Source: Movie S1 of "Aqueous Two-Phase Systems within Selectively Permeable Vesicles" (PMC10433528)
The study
The authors use microfluidics to make synthetic vesicles (no living cells) with a membrane of the triblock copolymer Pluronic L121. The vesicles enclose a water-based mixture of two polymers, PEG (6 kDa) and dextran (70 kDa), which can separate into two phases above a certain concentration. Vesicles are collected in a large excess of PEG solution, and the authors study how exchange across the membrane affects the mixture inside.

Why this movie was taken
It is part of the tests of membrane permeability to PEG. Confocal fluorescence; three panels of the same field: left green, middle red, right merge. From the text, green should be a labelled PEG (mPEG-FITC, 5 kDa) and red labelled dextran (dextran-Rh); the panels themselves are not labelled. The text says mPEG-FITC was put in the collection medium; whether any was also loaded inside is not stated for this movie, nor are the exact concentrations. The clock, read as h:min:s, runs from 00:00:00 to 00:25:45, about 15 s per frame. Scale bar length not given.

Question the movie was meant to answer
Does labelled PEG cross the vesicle membrane, and how are PEG and dextran distributed inside and outside the vesicles over time?

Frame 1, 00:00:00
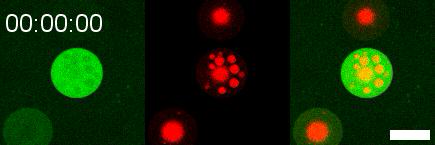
Each of these cell-free compartments is a vesicle walled by a Pluronic L121 membrane and filled with PEG and dextran in water. Above a threshold concentration, the two polymers demix into dextran-rich droplets within a PEG-rich phase; the droplets can then merge, which lowers their interfacial area. Water loss to the surrounding PEG solution could concentrate the contents and drive demixing, but if PEG itself crosses the membrane, its exchange also sets the composition inside. The labelled PEG tests that.

All three vesicles have already demixed, but to different extents. The central one holds about a dozen separate dextran droplets, whereas its two neighbours each hold one large dextran core, probably the product of earlier coalescence. Faint dextran signal fills the rest of each vesicle and the medium is dark, so dextran appears to be retained.

Labelled PEG is far brighter in the central vesicle than outside, only slightly dimmer over its droplets, modest in the lower vesicle and near background in the upper one. Passive entry from the medium would not readily build such an excess, so the label was probably loaded inside, with the dimmer vesicles perhaps older and partly emptied. Unequal loading or binding could also explain this; one frame cannot show the direction of transport.

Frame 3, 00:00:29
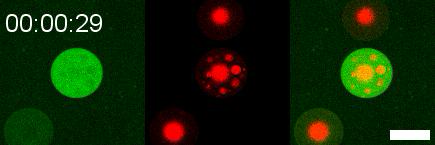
In the central vesicle the dextran-rich phase is coarsening by coalescence. Within the first 15 s, the large droplet just above the core disappears as a separate body while the core enlarges, so the two have very probably fused; one of the small droplets beside it has probably joined too. Fusion this quick suggests fluid droplets with little to stabilise their interfaces.

By 29 s several of the remaining droplets, such as the one below and to the right of the core, look smaller and dimmer without having touched it. Dense dextran droplets may be settling out of the optical section, or losing dextran to the core or the surrounding phase; a single plane cannot separate these. The neighbours keep their single cores, which fits a later stage of the same process.

Labelled PEG is already falling in all three vesicles. By 29 s the central one has lost about a sixth of its excess over the medium and the lower one about a quarter, while the medium shows no clear gain. Either the label leaves fast enough to see within half a minute or it bleaches at that pace; both would act on every vesicle at once.

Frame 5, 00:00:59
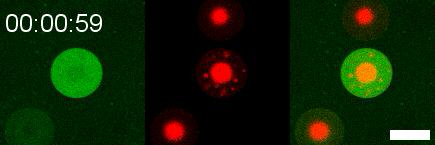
The central vesicle's dextran phase is gathering into one dominant core, approaching the single-core state of its neighbours in this plane. By 44 s the large droplet beside the core is gone and the core is wider and round, so the two have very probably fused and relaxed within 15 s. The core's growth looks too great for that droplet alone, so droplets outside the optical section probably joined too. A wider part of the core moving into the plane is less likely, because the neighbours' cores do not widen with it. From 44 to 59 s the core stops growing while the remaining droplets, notably those above and below it, shrink and fade, which fits settling out of plane as well as late merging or dissolution.

Labelled PEG keeps dropping: by 59 s the central vesicle has lost over a quarter of its starting excess and the lower one about 40%, and the upper one is nearly level with the medium. Over the central core the signal is about a tenth lower, consistent with partial exclusion from the dextran phase. The loss could be PEG leaving through the membrane, but photobleaching would look similar, and a large medium would dilute any escaping label. Dextran remains undetectable outside.

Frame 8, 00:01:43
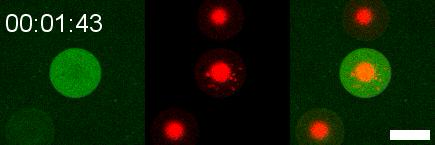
The central vesicle is steadily losing labelled PEG signal while its dextran phase goes on coarsening, now more slowly. The PEG signal falls frame by frame across the whole interior, and the vesicle's diameter barely changes, so dilution by swelling cannot explain it. The neighbours lose theirs too: the lower vesicle has given up over 60% of its starting excess, and the upper one, which began only slightly brighter than the medium, has just reached its level. Efflux through the membrane is probable, but bleaching remains possible, since either would take a similar fraction from each vesicle. The medium shows no clear rise, as expected if escaping label disperses into a large volume.

The central dextran core keeps nearly the same width. Droplets above it disappear from the plane, while small ones gather below and beside it, some touching its edge by 1:29 and leaving its outline uneven at 1:43, probably just before or during fusion. These clustered droplets may have drifted into the plane or formed by fresh demixing. The neighbours keep single cores, and no dextran appears outside.

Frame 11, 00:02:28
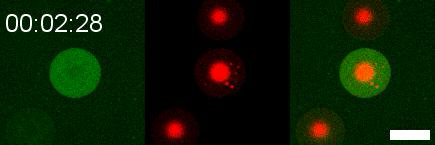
The central vesicle's dextran core is taking up its nearest droplets while labelled PEG keeps declining around it. The droplets that roughened the core's left and lower edges are gone by 1:58, leaving it round but no wider, so they very probably fused and interfacial tension restored the circular outline; they were too small to enlarge the core measurably. Droplets survive mainly on the right. By 2:28 two bright ones sit below and to the right of the core, larger than those there 15 s earlier. They could be products of small droplets merging with each other, or droplets drifting into the plane. Coarsening therefore continues with fewer partners left.

Labelled PEG dims gradually throughout the vesicle at constant diameter, and the lower vesicle fades toward the medium. The upper vesicle has passed it: by 2:28 its interior is slightly darker than outside. The medium must therefore carry real signal, probably its added labelled PEG, and loss does not stop at equal brightness. Retained dextran could lower PEG's level inside, or bleaching could outrun resupply; the steady dextran signal cannot settle it, because it comes from a different dye. The dip over the central core persists, consistent with a PEG-poor dextran phase. Dextran stays undetectable outside.

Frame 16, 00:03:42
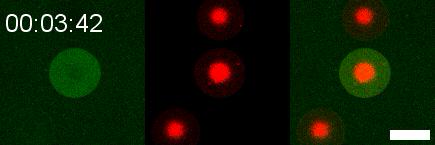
The central vesicle has almost cleared the dispersed dextran droplets from this plane, while its labelled PEG keeps falling. The two bright droplets below and to the right of the core shrink and fade from 2:43 and are gone by 3:27 without visibly reaching it. The core widens little, if at all, so direct fusion is not the obvious route; they probably left the optical section or lost dextran to larger bodies by Ostwald ripening. A few faint specks remain, and the core's lower-left edge roughens slightly at 3:27 to 3:42, perhaps where small droplets are joining.

Labelled PEG declines smoothly at constant diameter, and the lower vesicle has become nearly indistinguishable from the medium. The upper vesicle goes further below it, to about 0.87 of the outside signal. Efflux or bleaching could bring the vesicles down to the medium, but passing below it needs partitioning against dextran or bleaching beyond resupply. All three dextran cores nevertheless persist, so losing label need not mean losing total PEG: unlabelled PEG from the surrounding excess could be replacing it, or only a small part of the labelled material may be leaving. Dextran stays undetectable outside.

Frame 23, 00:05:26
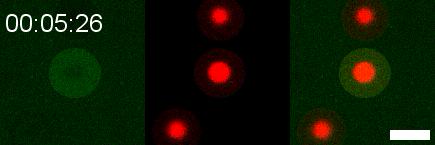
The central vesicle has nearly finished gathering its visible dextran into one core. At 3:57 a few small droplets sit just below it. By 4:12 one remains close to its lower edge, and that is gone by 4:27, leaving a smooth, round core. Fusion is the likely fate of those nearest the core, and interfacial tension would restore the circular outline. The core looks slightly wider by 5:26, but so do the neighbours' cores, so a small change of focal plane explains this better than added dextran. Demixing persists in all three.

Labelled PEG in the central vesicle falls to about 1.8 times the medium at constant diameter. It dims evenly around the core, without a visible gradient inward from the membrane, so if it is escaping, crossing the membrane is slower than mixing inside. Uniform bleaching would look the same. The lower vesicle now repeats what the upper one did: it reaches the medium's level at about 4:45 and is slightly darker by 5:26. Equality is thus a crossing point for both neighbours, and equilibrium would equalise PEG's chemical potential rather than its concentration, so retained dextran could hold it lower inside. The dip over the central core remains, while dextran itself stays undetectable outside.

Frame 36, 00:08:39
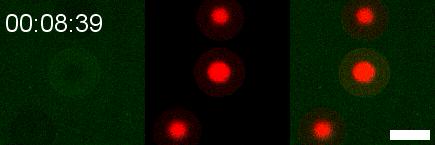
The central vesicle has lost most of its excess of labelled PEG, while its dextran phase has come to rest as one round core of nearly constant width. The PEG signal outside the core falls steadily to about a quarter above the medium by 8:39, and the signal over the core is about the same as the medium or slightly lower. Its decline follows roughly the same exponential course as that of the neighbours, with a time constant near 3 min, so the three vesicles seem to run one process from different starting levels. First-order efflux would do this, but so would bleaching.

Both neighbours are now clearly darker than their surroundings, at about four-fifths of the medium, and their fall is slowing. They seem to be settling at a similar level although they began with very different amounts of label, which fits exchange with a common medium. Trapped dextran could hold PEG below the outside level, or bleaching could outpace resupply.

All three dextran cores persist and the medium shows no dextran, so the contents stay demixed and dextran is retained.

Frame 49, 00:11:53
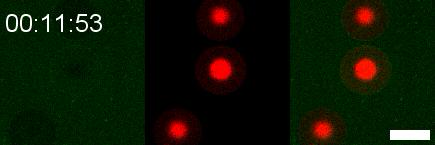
The central vesicle's PEG-rich phase has come level with the medium in labelled PEG. Its excess shrinks to about 7% by 10:53 and about 2% at 11:53. The interior then no longer stands out, except for the dextran core, a small patch darker than the medium, and a very faint bright rim at the vesicle's edge. The core has kept excluding PEG, as expected of a dextran-rich phase; the rim is probably a little label associated with the membrane, although an optical edge effect could add to it.

This match is what efflux to near-equilibrium would produce, but both neighbours passed through the same level and now sit at about three-quarters of the medium across their interiors, so it is probably only a crossing point. Retained dextran could lower PEG's equilibrium level there; alternatively, label trapped behind a slowly permeable membrane could bleach while the medium is replenished by diffusion.

The dextran cores hold their size and none fragments or dissolves, so coarsening is essentially finished in this plane. The medium still shows no dextran.

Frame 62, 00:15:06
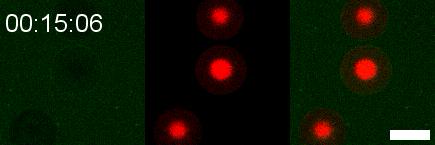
The central vesicle's labelled PEG is slipping below the level of the medium, so the match at 11:53 was a crossing point. Its PEG-rich phase passes the medium's level at about 12:40 and is roughly 10% lower by 15:06, when the dark patch over the core has broadened and the whole disc is faintly recognisable. It follows both neighbours, which crossed earlier and stay at about 0.7 of the medium.

Efflux down a simple concentration gradient would stop at equality, so something else must hold the label below it. Dextran persists at low level in the PEG-rich phase as well as in the core, and could lower PEG's equilibrium concentration throughout the interior; bleaching faster than resupply across the membrane remains an alternative. The medium itself has dimmed by several percent since the start, so some bleaching or focus drift is present.

Vesicle diameters and dextran cores are essentially unchanged, arguing against large net water flow. The contents stay demixed, and dextran remains undetectable outside.

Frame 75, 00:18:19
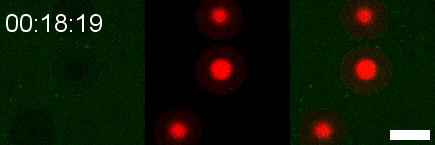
The central vesicle keeps labelled PEG below the medium's level, and the change has become slow: the deficit grows from about 10% to about 16%, while both neighbours stay near 30%. Its outline is now recognisable as a weakly darker disc, darkest over the dextran core. PEG therefore appears to step down from the medium to the PEG-rich phase to the core, supporting the earlier reading that 11:53 was a crossing point. Slowing like this fits an approach to a partition balance set by retained dextran, but a steady state between bleaching and resupply across the membrane would look similar.

The faint rim persists around the vesicle, most visible along its upper edge, and a small bright spot appears there by 17:19 and persists to 18:19. Labelled material is probably sticking to the membrane; similar specks in the medium suggest a captured aggregate rather than PEG caught in transit.

The three dextran cores and the vesicle diameters hold steady, so the contents remain demixed with little net volume change, and no dextran appears outside.

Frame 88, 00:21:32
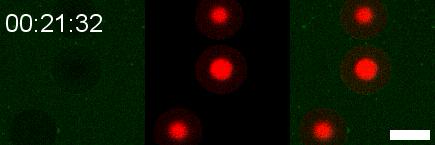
The central vesicle is still drifting very slowly towards the state of the lower one. Its labelled PEG sits slightly further below the medium, so by 21:02 to 21:32 its whole disc is a little easier to recognise, though the change is near the noise. It stays darkest over the dextran core and paler than the lower vesicle. If both are approaching a similar endpoint, the central one is simply later, as its higher starting label would predict. Dextran-controlled partitioning and bleaching balanced by resupply both still fit.

The bright spot at the central vesicle's upper edge weakens by 19:48 and is gone by 20:33, so my "captured aggregate" was at most a temporary attachment; it probably detached, left the plane or bleached. A similar speck lies against the lower vesicle's right edge from about 20:33.

All three dextran cores and vesicle diameters are steady, and the medium shows no dextran: the contents remain demixed, with dextran retained.

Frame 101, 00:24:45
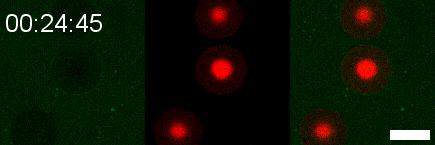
The vesicles stay close to a plateau: the central one keeps labelled PEG below the medium, at about 0.77 of it and lowest over the dextran core, drifting only a few percent since 21:32. It has almost reached the upper vesicle's level, while the lower one is darkest at about 0.66. Vesicles that began with very different label have thus come close together, which fits exchange with one medium. Its early excess has gone while 70 kDa dextran stays inside, as expected if 5 kDa PEG crosses in minutes. In other work on Pluronic L121 vesicles, however, dyes above about 500 Da barely crossed (PMC9440086), so escape of free dye or small fragments is another possibility. Net entry of label is never seen directly, and bleaching still clouds both the rate of loss and the final deficit.

All three dextran cores become slightly smaller from about 22:46 to 23:31, and the neighbours' also dimmer; the central core's display saturation would hide dimming. Such a joint change points to a small focus shift rather than dissolution or leakage, since the vesicles keep their diameters and no dextran appears outside. Demixing persists in all three, as expected if PEG from the medium replaces what leaves.

The speck on the lower vesicle's edge is gone by 23:16, so that attachment was also temporary.

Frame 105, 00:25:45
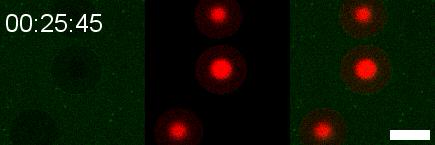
The three vesicles show little change in this last minute, so the system ends close to a steady state. Labelled PEG in the central vesicle stays at about three-quarters of the medium, now level with the upper vesicle, and lowest over the dextran core; the lower vesicle is somewhat darker, at about two-thirds. A PEG speck beside the central vesicle's lower-left edge fades by 25:45, like the earlier temporary ones.

The neighbours' dextran cores dim no further, which weakens any suggestion of slow dissolution. All three vesicles remain demixed at constant diameter, with no dextran outside.

Over the whole movie, label leaves or bleaches within minutes in all three vesicles, most simply by labelled PEG crossing the membrane, while dextran is retained and, in the central vesicle, gathers into one core. The label's exit is inferred from its decline, and its entry was never seen directly; the shared level reached from different starts hints at exchange in both directions. Bleaching one vesicle and watching its signal recover would test entry, and a lower illumination dose would show whether the final deficit is true partitioning.

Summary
These cell-free vesicles enclose PEG and dextran behind a Pluronic L121 membrane. At 00:00:00 all three have demixed, but only the central one still holds many dextran droplets, and it is rich in labelled PEG. Over the first minutes its droplets gather into one core. Fusion is very probably the main route, although some droplets fade without touching the core and may have left the plane or dissolved. Clustered droplets remain at 1:43; by 5:26 there is one smooth core.

Meanwhile labelled PEG falls in all three vesicles with a similar time constant, near 3 min at first. They start at about 1.2 (upper), 2 (lower) and 6 (central) times the medium, pass its level at about 1:40, 4:45 and 12:40, and slow to about 0.65 to 0.76 of it by 25:45. The medium itself dims by about 14%. Vesicle diameters change by no more than about 2%, so swelling does not explain the loss. Dextran stays inside, and demixing persists to 25:45, probably because unlabelled PEG from the excess outside replaces what leaves.

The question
The movie answers partly. Labelled PEG probably crosses the membrane within minutes: each vesicle's excess disappears, and vesicles with very different starting levels end close together, as exchange with one medium would predict. No frame shows net entry, and bleaching could contribute to the fall or cause much of it. The medium shows no matching rise, as dilution would predict. Earlier dye tests put the size limit of Pluronic L121 vesicles near 500 Da (PMC9440086), so escape of free dye or small labelled fragments also needs excluding before the loss is read as passage of whole 5 kDa PEG.

Distribution is clearer. Dextran concentrates in the core, remains faint in the surrounding PEG-rich phase and is undetectable outside throughout. Labelled PEG starts higher inside all three vesicles, most of all the central one; by 18:19 and 25:45 it is highest in the medium, lower in the PEG-rich phase and, in the central vesicle, lowest over the core.

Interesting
1. The vesicle richest in labelled PEG is also the least coarsened at 00:00:00, and the three vesicles follow the same decay from different starting levels. They may be one process seen at different times since collection, with the central vesicle a few minutes younger than the lower one. Moderately sure; unequal loading could mimic this. Test: image vesicles of known age in the dark, exposing each once.

2. Labelled PEG ends below the medium in all three vesicles, even outside the core (18:19, 25:45). Retained dextran may lower its equilibrium level, or bleaching may outpace resupply. The deficit is sure, the cause is not. Test: vary illumination and dextran content separately, with a calibrated PEG signal.

3. Once the central droplets have gathered, all three dextran cores narrow and widen together in this plane, for example narrowing between 22:02 and 23:31. Vesicles of different history are unlikely to change phase volume in step, so a drifting focal plane is the better explanation; this may also account for much of the lower core's narrowing by 1:43. Fairly sure. Test: z-stacks measuring core volume alongside labelled PEG.

